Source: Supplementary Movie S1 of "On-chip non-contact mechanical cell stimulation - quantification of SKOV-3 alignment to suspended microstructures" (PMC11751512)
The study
The authors culture human SKOV-3 ovarian cancer cells on poly-L-lysine-coated glass in PDMS microchannels. In some devices a PDMS block, the "micro-piston", hangs from the channel ceiling. At rest it sits about 108 µm above the glass, in a channel about 313 µm high, and does not touch the cells. They ask whether such a structure influences cell behaviour.

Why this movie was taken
To follow cells live with and without a micro-piston. The file opens with a title card and joins four clips: 1, 300 µm square micro-piston; 2, 300 µm triangular micro-piston; 3, no piston, channel about 313 µm high; 4, no piston, channel 200 µm high. Live images are label-free bright-field (CytoSmart, in an incubator), every 30 min for 48 h per clip. Phase-contrast images were also taken before and after live imaging, and cell outlines were drawn by hand in ImageJ. Insets in clips 1 and 2 show automated area coverage. The last frame is probably from clip 4. No scale is stated.

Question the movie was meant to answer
How do the cells grow, move and arrange themselves over two days in channels with and without a suspended micro-piston?

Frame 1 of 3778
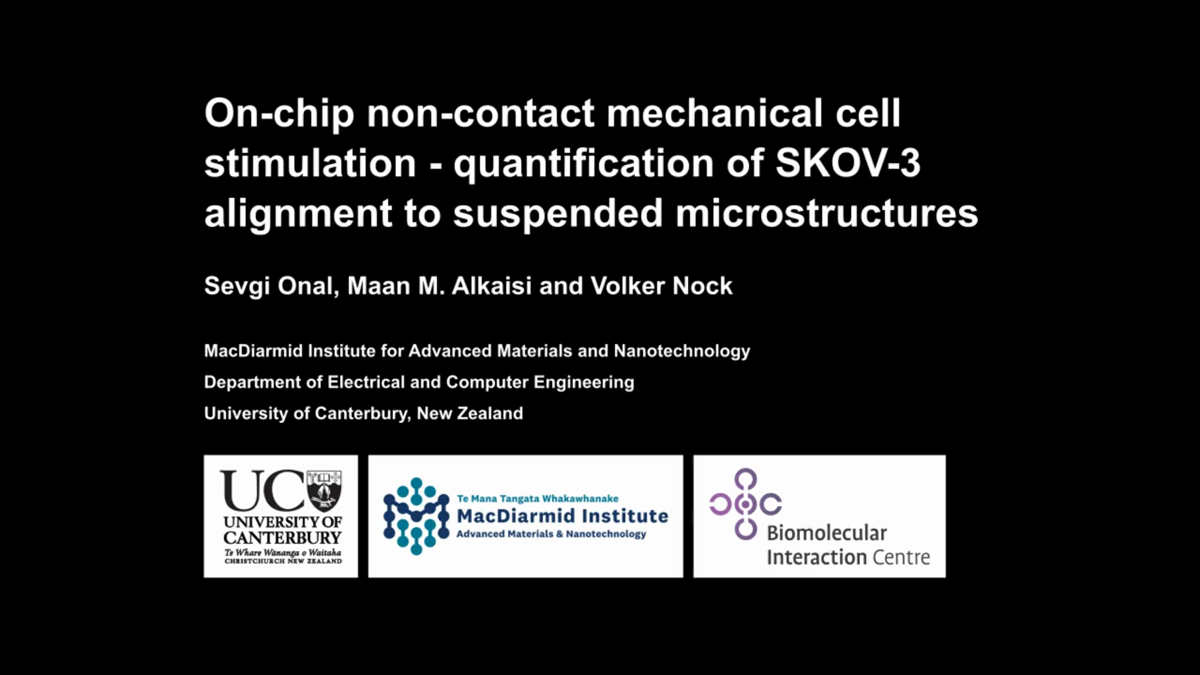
SKOV-3 cells are human ovarian cancer cells that grow attached to a surface. Here they sit on glass coated with poly-L-lysine, whose positive charge holds the negatively charged cell surface until integrins engage matrix proteins that the cells secrete or take from serum. In ordinary culture, SKOV-3 cells spread and crawl by pushing out actin-driven lamellipodia, gripping through focal adhesions and pulling the rear forward with myosin. They round up to divide, typically about once every one to two days, so 48 h should allow roughly one or two divisions per cell. As space fills, crowding and contact with neighbours usually restrict movement and can make elongated cells line up.

The experiment asks whether a PDMS block hanging about 108 µm overhead, far beyond a cell's reach, changes this behaviour. Any influence would have to be indirect, perhaps through local flow, nutrient and oxygen supply, or where cells settled at seeding. The two piston-free channels test whether channel height alone matters.

No cells are visible yet: this is the title card, so their starting density, shape and orientation are unknown. Its wording, "alignment to suspended microstructures" and "mechanical cell stimulation", gives the authors' interpretation, which the clips still have to support.

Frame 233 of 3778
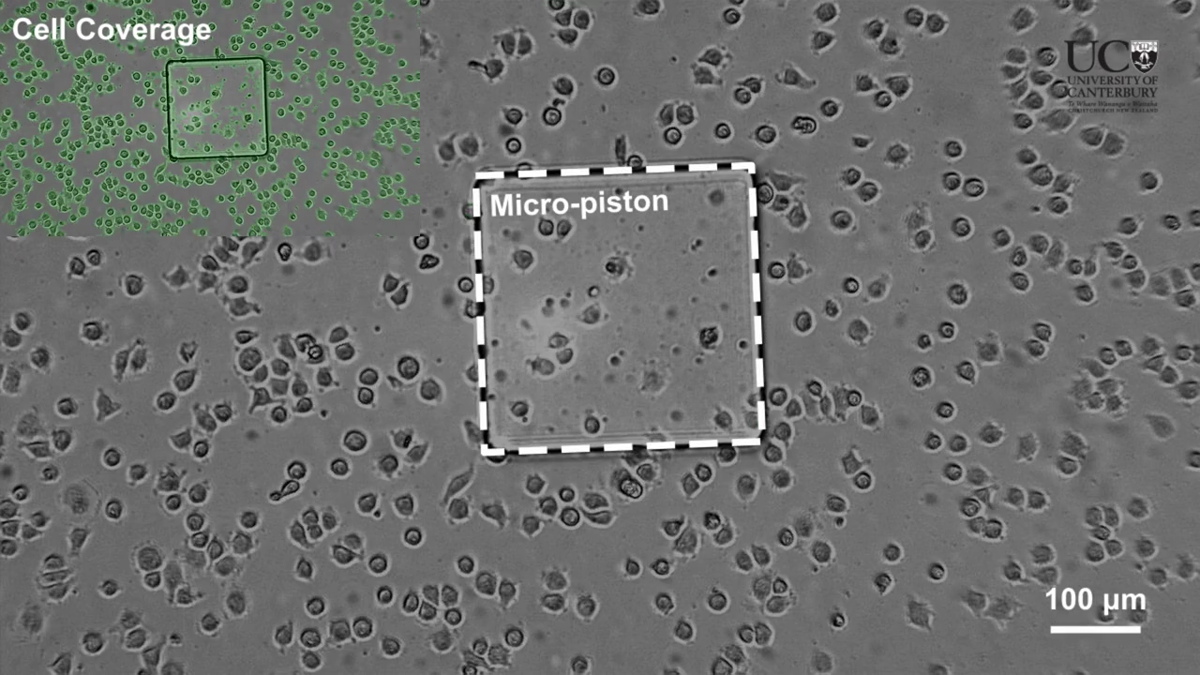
The SKOV-3 cells in the square-piston device are still in the early stages of attaching and spreading. Many remain compact and round, about 20 µm across by the scale bar, while others have flattened and put out short, ragged protrusions, probably the first actin-driven probing of the coated glass. Touching pairs could be daughters of recent divisions or cells that settled together; one image cannot tell.

Cells are already sparser beneath the piston than around it. Seeding could explain this without any response to the structure: the block leaves only about 108 µm of medium above the glass, against 313 µm elsewhere, so roughly a third as many suspended cells would settle there. Flow around the block during loading could add to this.

The clip's caption says cells orient under the piston's periphery, but those near its edges show no clear shared orientation yet. This is therefore a useful baseline: later crowding at the border would have to be judged against this initial density difference.

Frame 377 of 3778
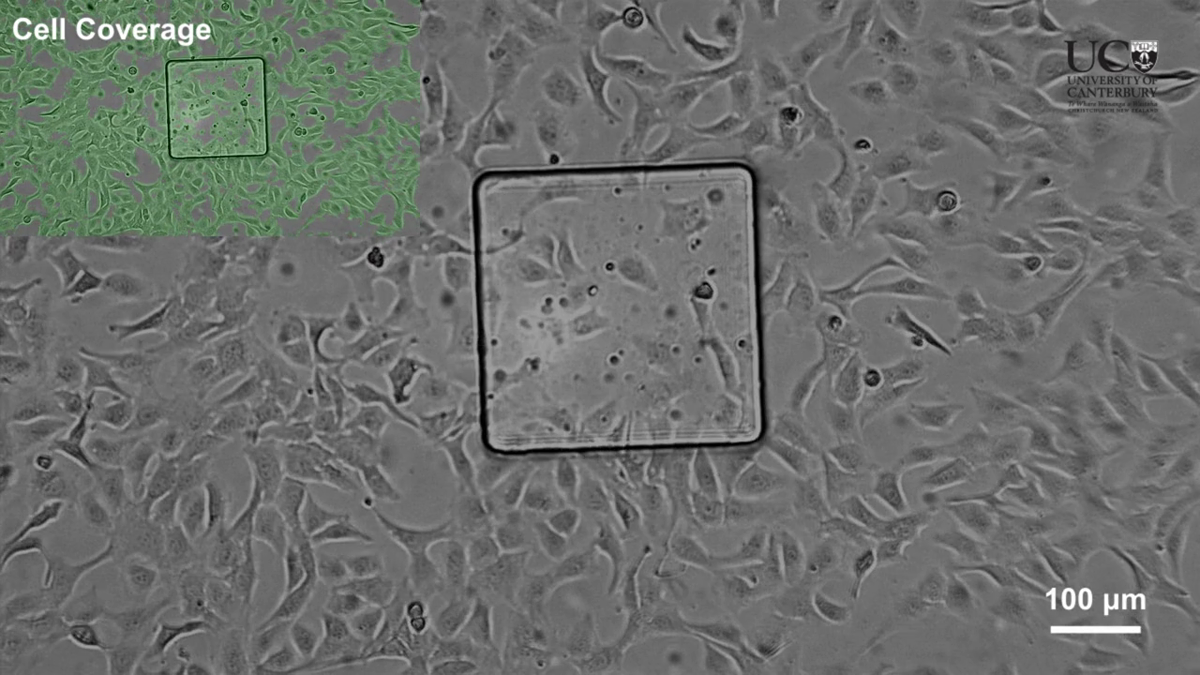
The cells have moved from attachment to a spread, motile state, and most of that change came early in the interval: the compact cells flattened into spindle and polygonal shapes, then mainly changed shape and shuffled among their neighbours. Integrin adhesions, reinforced by actin and myosin, probably drive this. Coverage therefore rose largely because each cell occupies more glass, so the inset alone cannot show proliferation. The few rounded cells could be dividing or dying.

Beneath the piston, cells also spread and changed position, so the space remains permissive, but it is still sparser than outside, consistent with the initial deficit. One cell there extended a long process to a dark clump of material, which later shifted while the cell stayed in contact, probably by traction.

Many cells just outside the lower edge now point roughly perpendicular to it, and some lie across or just inside the border. This could reflect movement into freer space; small aligned groups far from the piston show that neighbour contact can also produce order.

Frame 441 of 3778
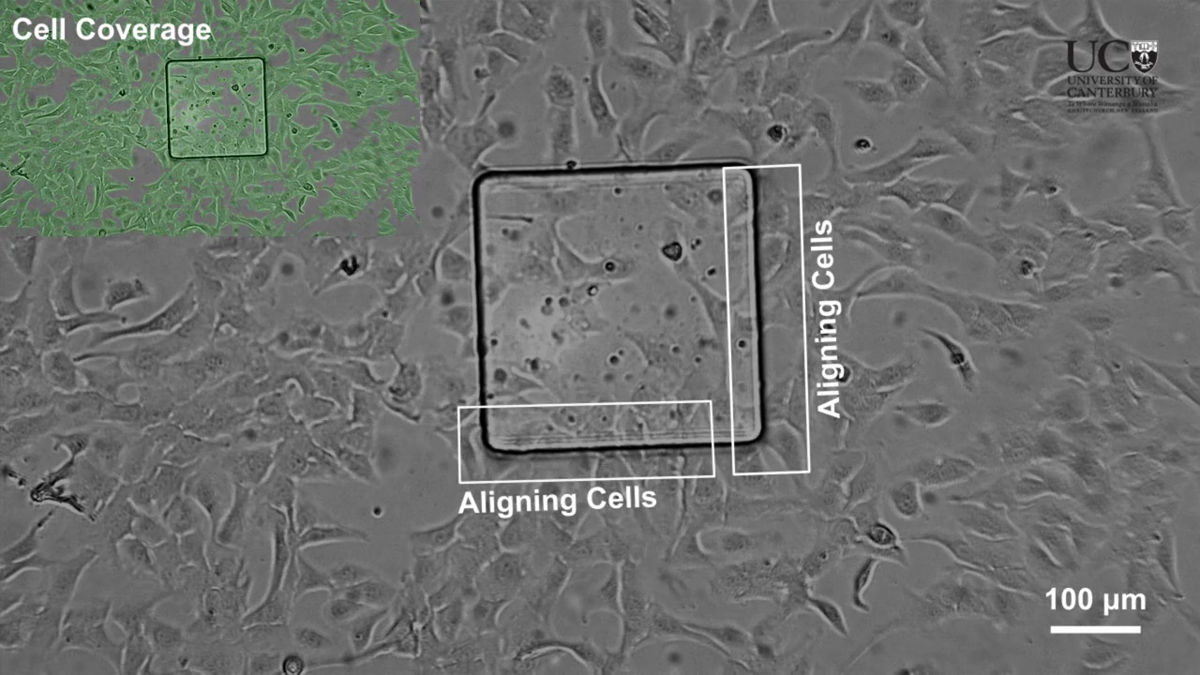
The cells are still migrating and reshaping, and the population at the piston's lower border is extending inward: cells and processes now occupy a strip just inside that edge, while much of the centre remains sparse. Crawling from the denser surroundings into freer glass would explain this. Beneath the piston, the cell attached to the dark clump stretched into a long spindle as the clump moved farther inward, supporting the earlier idea of traction.

A rounded cell at the left border was briefly replaced by two rounded bodies, then neither remained, consistent with division and respreading, although detachment is possible. Coverage shows no clear rise, so rearrangement dominates.

The authors now label "aligning cells", but the two borders differ: many cells at the lower edge run across it, whereas several beside the right edge lie roughly along it. This suggests local crowding, neighbour contact and available space could contribute, rather than one common orientation response. Refraction at the piston edge also obscures cell outlines there.

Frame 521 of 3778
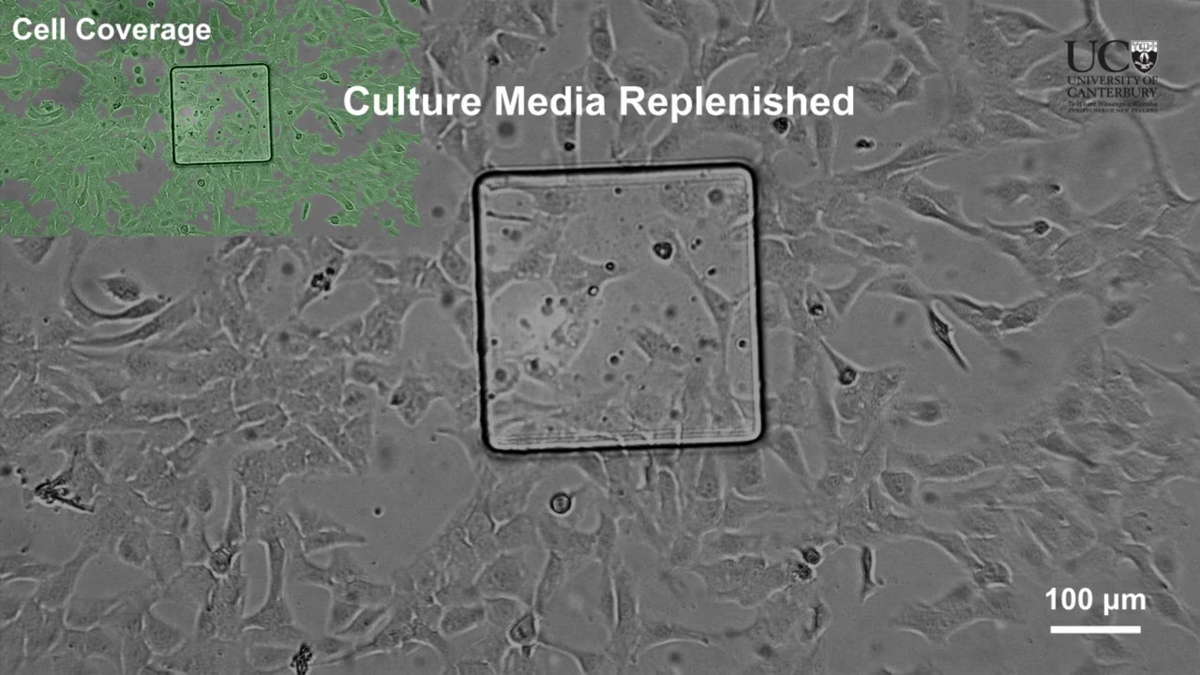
The population keeps rearranging, and cells beneath the piston now show signs of cycling as well as crawling. A spread cell there withdrew within about half an hour into a compact, refractile sphere, and a straight dark band lay across the middle of that sphere before it became angular and flattened again. Adherent cells entering mitosis loosen their matrix adhesions and stiffen their cortex (PMC10104879), and such a band is what chromosomes lined up at metaphase look like, so this was very probably a division, although I cannot resolve two daughters. Either way, the cell could round up and respread under the block.

The neighbouring spindle cell stays attached to the dark clump, which moves only slightly, and cells persist inside the lower border while the centre stays partly open. Open gaps also remain outside, so the population is not simply filling free space.

The caption now announces fresh culture medium, which would renew nutrients and growth factors, dilute waste and briefly add flow. The cells still lie exactly as before and the clump is still in place, so this view probably precedes the exchange and cannot yet show whether adhesions withstand it. A new rounded cell below the piston could be entering mitosis or detaching; later frames can decide.

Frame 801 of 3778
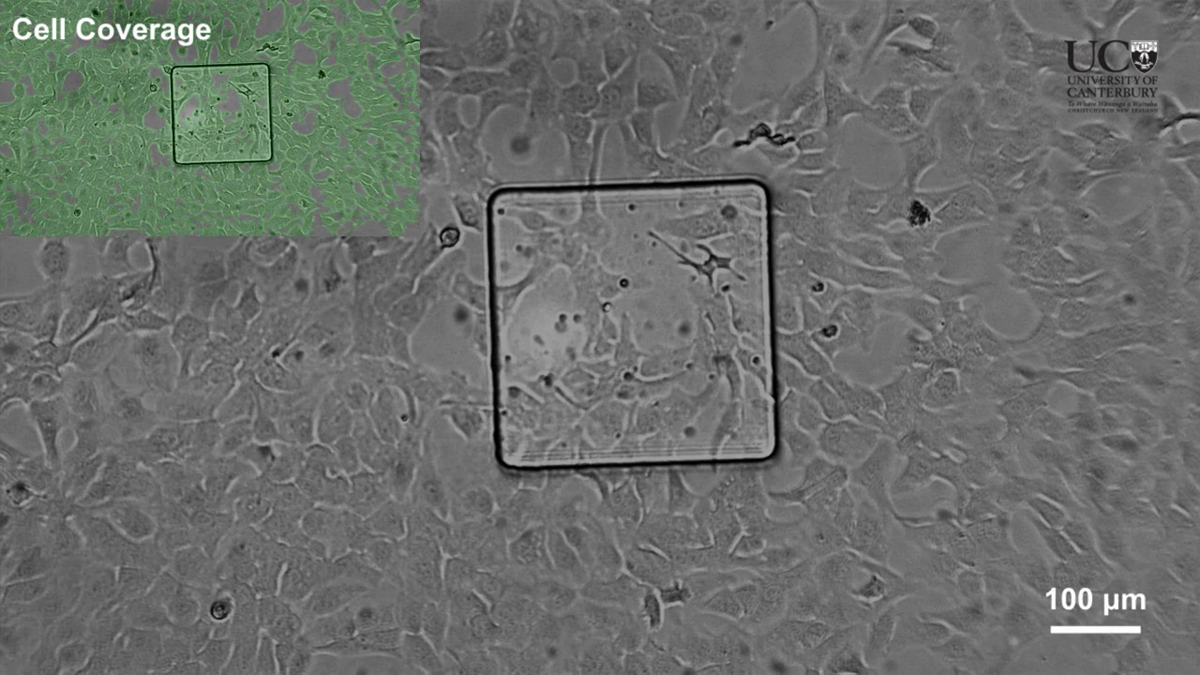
The SKOV-3 population is packing into a near-continuous sheet, and division now visibly contributes. The rounded cell below the piston splits into two compact bodies that flatten side by side within about an hour and a half, straight through the medium exchange. Other spheres below the piston, and at least two beneath the block in the hours after it, also give way to paired bodies that respread. The block is therefore no bar to mitosis.

Most cells stay spread across the exchange, so their adhesions withstood it; only the dark clump under the piston is gone at once, probably washed away. Large gaps shrink soon afterwards, then filling slows. Below the piston, many earlier spindles become closely fitted polygonal cells, as expected when neighbours limit elongation. Fresh medium cannot be separated from time as the cause.

Under the piston, the lower cell zone has thickened inward, while smooth-edged central pockets persist, as they do outside. One cell at the upper border stretches across it for much of the interval, so the edge is no barrier. Two cells beneath the block rounded together late: one gave two small bodies that respread, while the other became a dark, star-shaped cell, either respreading after mitosis or shrinking in distress.

Within the authors' "aligning cells" boxes, orientations remain mixed, so crowding and inward migration still explain the pattern adequately.

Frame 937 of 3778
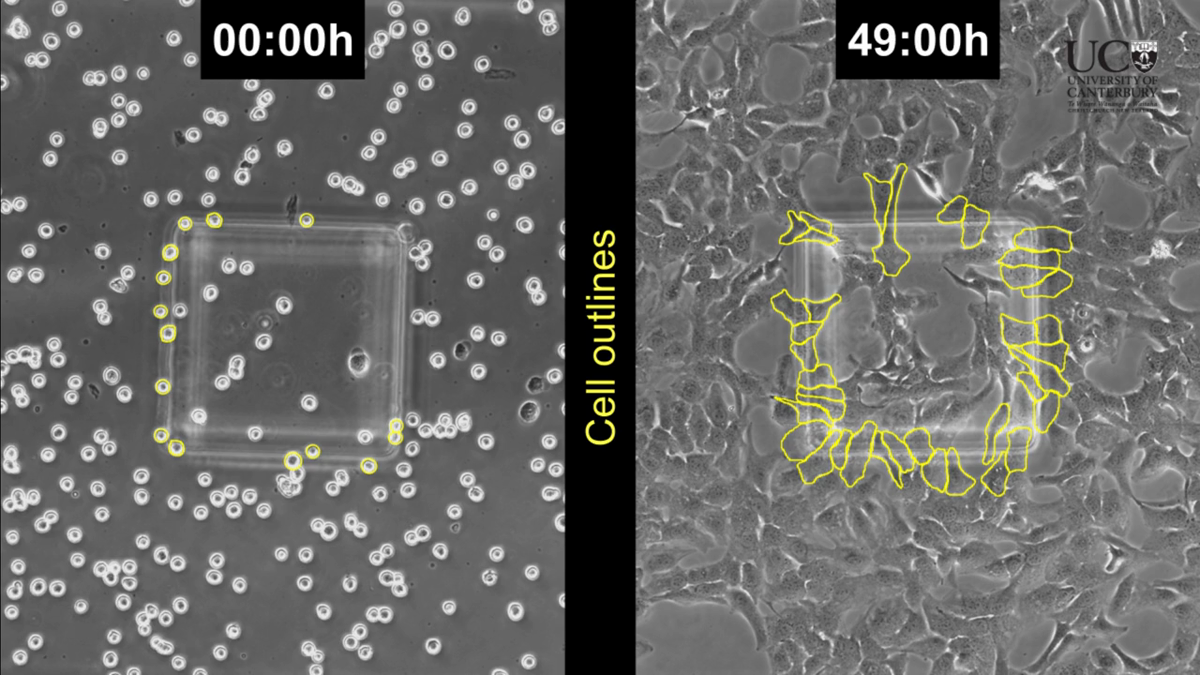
Over the two days the SKOV-3 cells changed from scattered, phase-bright spheres that had barely attached into a spread, mostly confluent sheet. This paired comparison is a summary rather than new time. The 0 h view supports the seeding explanation: cells were already sparser beneath the piston before spreading or migrating.

Outlined border cells roughly double by 49 h. The right border had almost none at first, except at its lower corner, yet now carries a row of them, so cells must have crawled or spread in, perhaps helped by division. Many lower and right-edge cells now lie across the border, which revises my earlier reading that right-edge cells ran along it. Upper-left cells remain mixed, some bordering persistent gaps.

A perpendicular tendency is thus clearer, but spread cells reach an edge more often than spheres, and selecting cells at the edge favours those stretched across it. Without matched outlines elsewhere, inward migration and crowding remain sufficient; mechanical stimulation is not shown.

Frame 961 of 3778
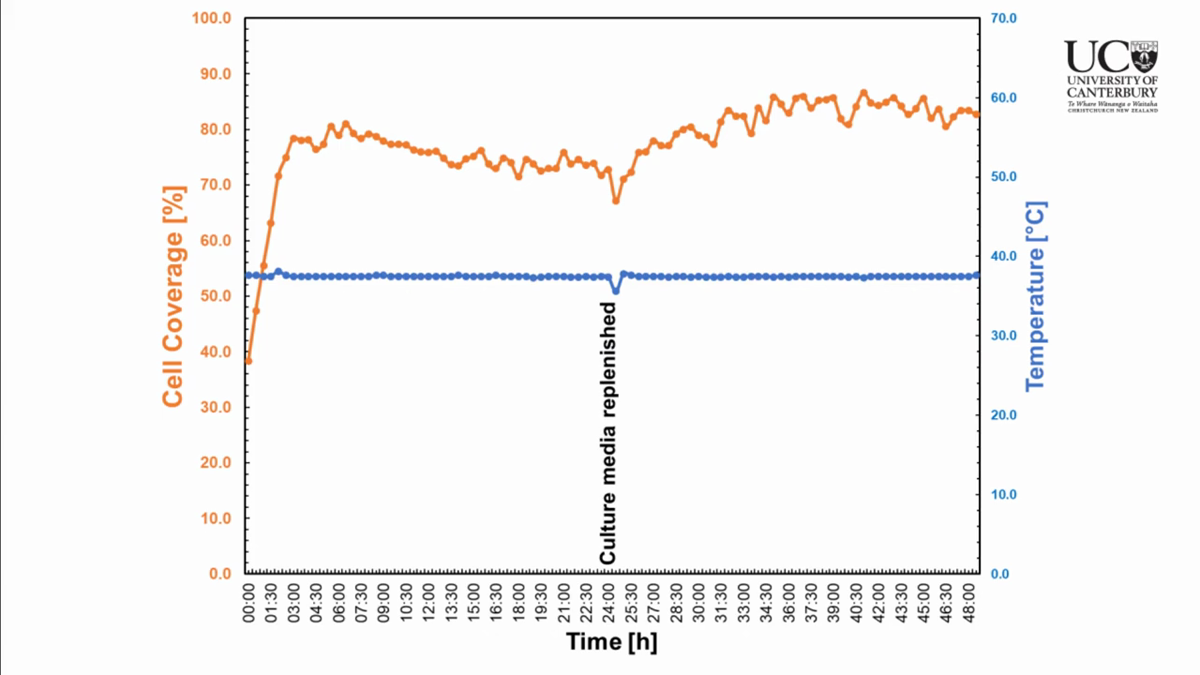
The coverage record now separates the population's spreading phase from its later filling phase. Coverage doubles from about 38% to 78% in the first three hours, far too fast for division, which supports attachment and flattening as the cause. It peaks near 81% at about 6.5 h, then drifts down to about 72% by 24 h. Cells were probably elongating and contracting then, though very thin, low-contrast cells might escape detection, and some could have detached.

At the medium exchange, coverage dips to about 67% as temperature falls roughly 2 °C. It recovers within about an hour and a half, so respreading or a brief measurement disturbance fits better than regrowth. The slower climb to about 85% by 35 h suits proliferation, perhaps helped by renewed growth factors, because the decline reverses right at the exchange. The later plateau suggests crowding, but an area measure cannot show whether division continued, or whether cells aligned at the piston.

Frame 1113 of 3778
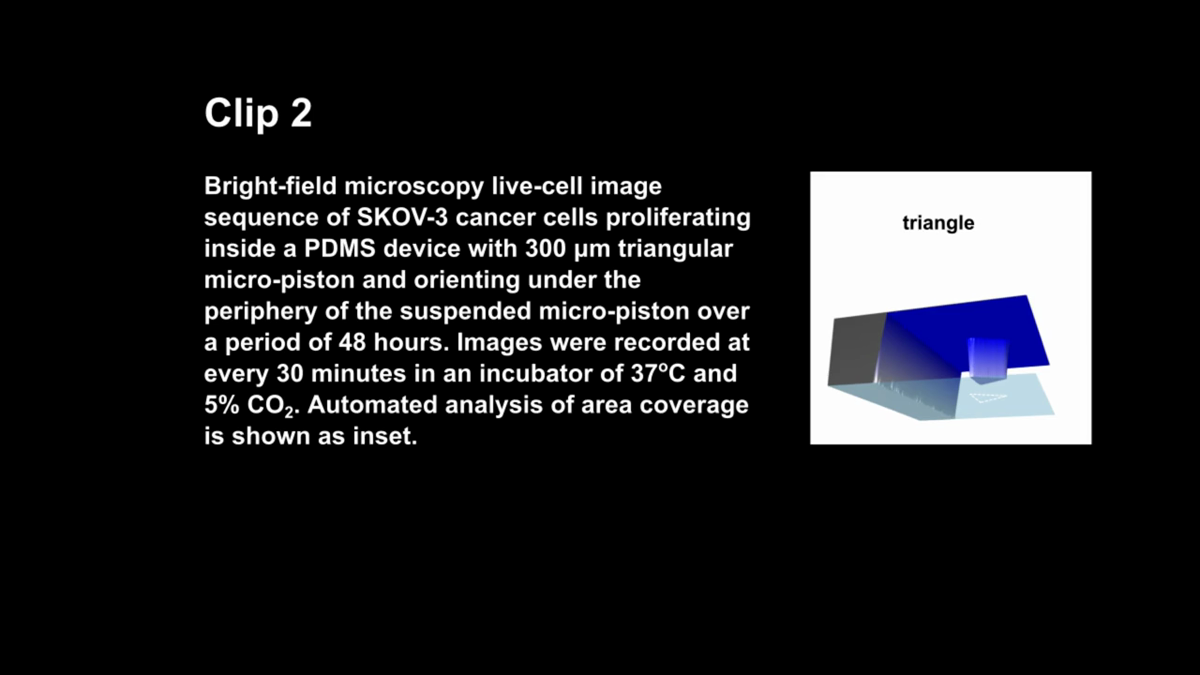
No SKOV-3 cells are visible here: clip 1 ends on its unchanged coverage record, and this card introduces a separate culture under a triangular piston. "Proliferating" and "orienting under the periphery" are the authors' description, still to be checked against the cells.

The new shape offers a useful test. If 300 µm is the side of a roughly equilateral triangle, the shaded area is less than half that of the square, and its centre lies only about 87 µm from the nearest edge instead of 150 µm. Cells crawling inward from denser surroundings should therefore close the space sooner, pointing across whichever edge they enter. Starting density matters most: if cells begin equally dense under and around the block yet still turn across its borders, the seeding-and-infill explanation weakens. If the shaded zone again starts sparse, it remains sufficient. Similar orientation away from the piston would instead point to ordinary crowding.

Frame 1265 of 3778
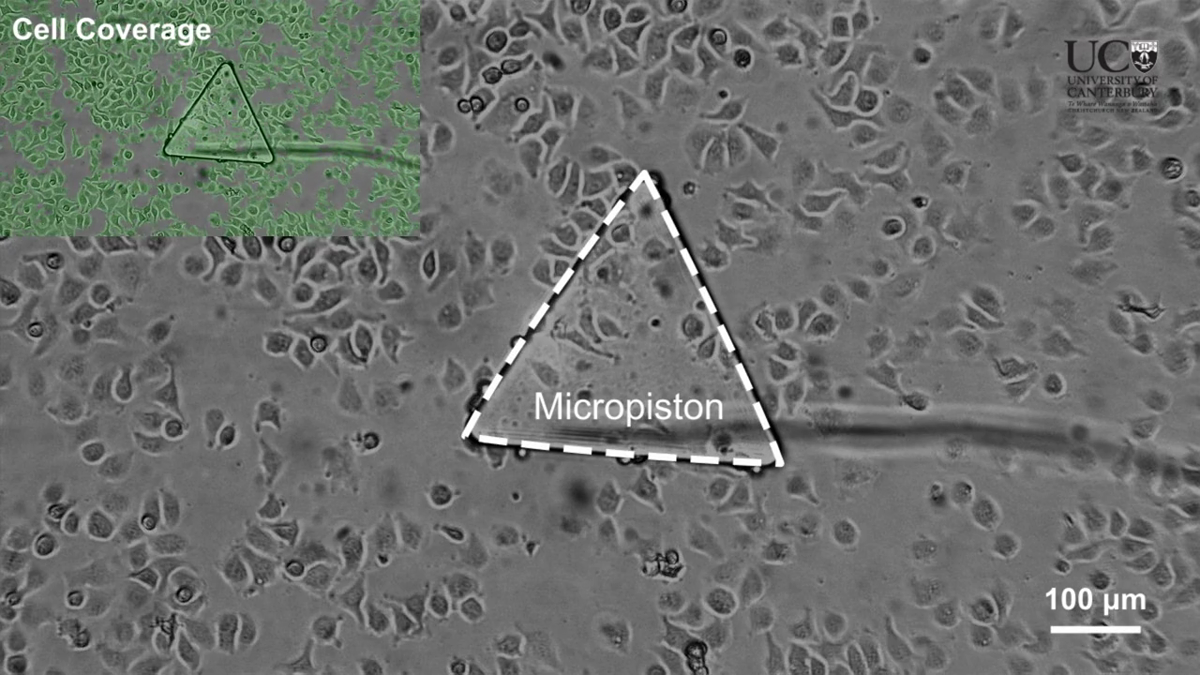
The SKOV-3 cells under the triangular piston are already adhering and polarising at the first view of this culture: many are flattened, angular or tapered, with actin-driven protrusions probably extending over the glass. Rounded cells scattered among them may be late attachers, dividing or dying. This population looks further spread than the square-piston culture did at its first view, so matching times need not mean matching stages.

Beneath the block, a few cells have spread in the upper half while the lower half is nearly empty, although piston texture hides faint cells. Gaps also extend to the left and below, so uneven seeding or loading flow may add to the shallow-medium effect. Cells near the borders share no clear orientation.

By the scale bar each side is about 350 µm, so 300 µm is probably the triangle's height; I underestimated its area, which is nearer 60% of the square's, with its centre about 100 µm from each edge.

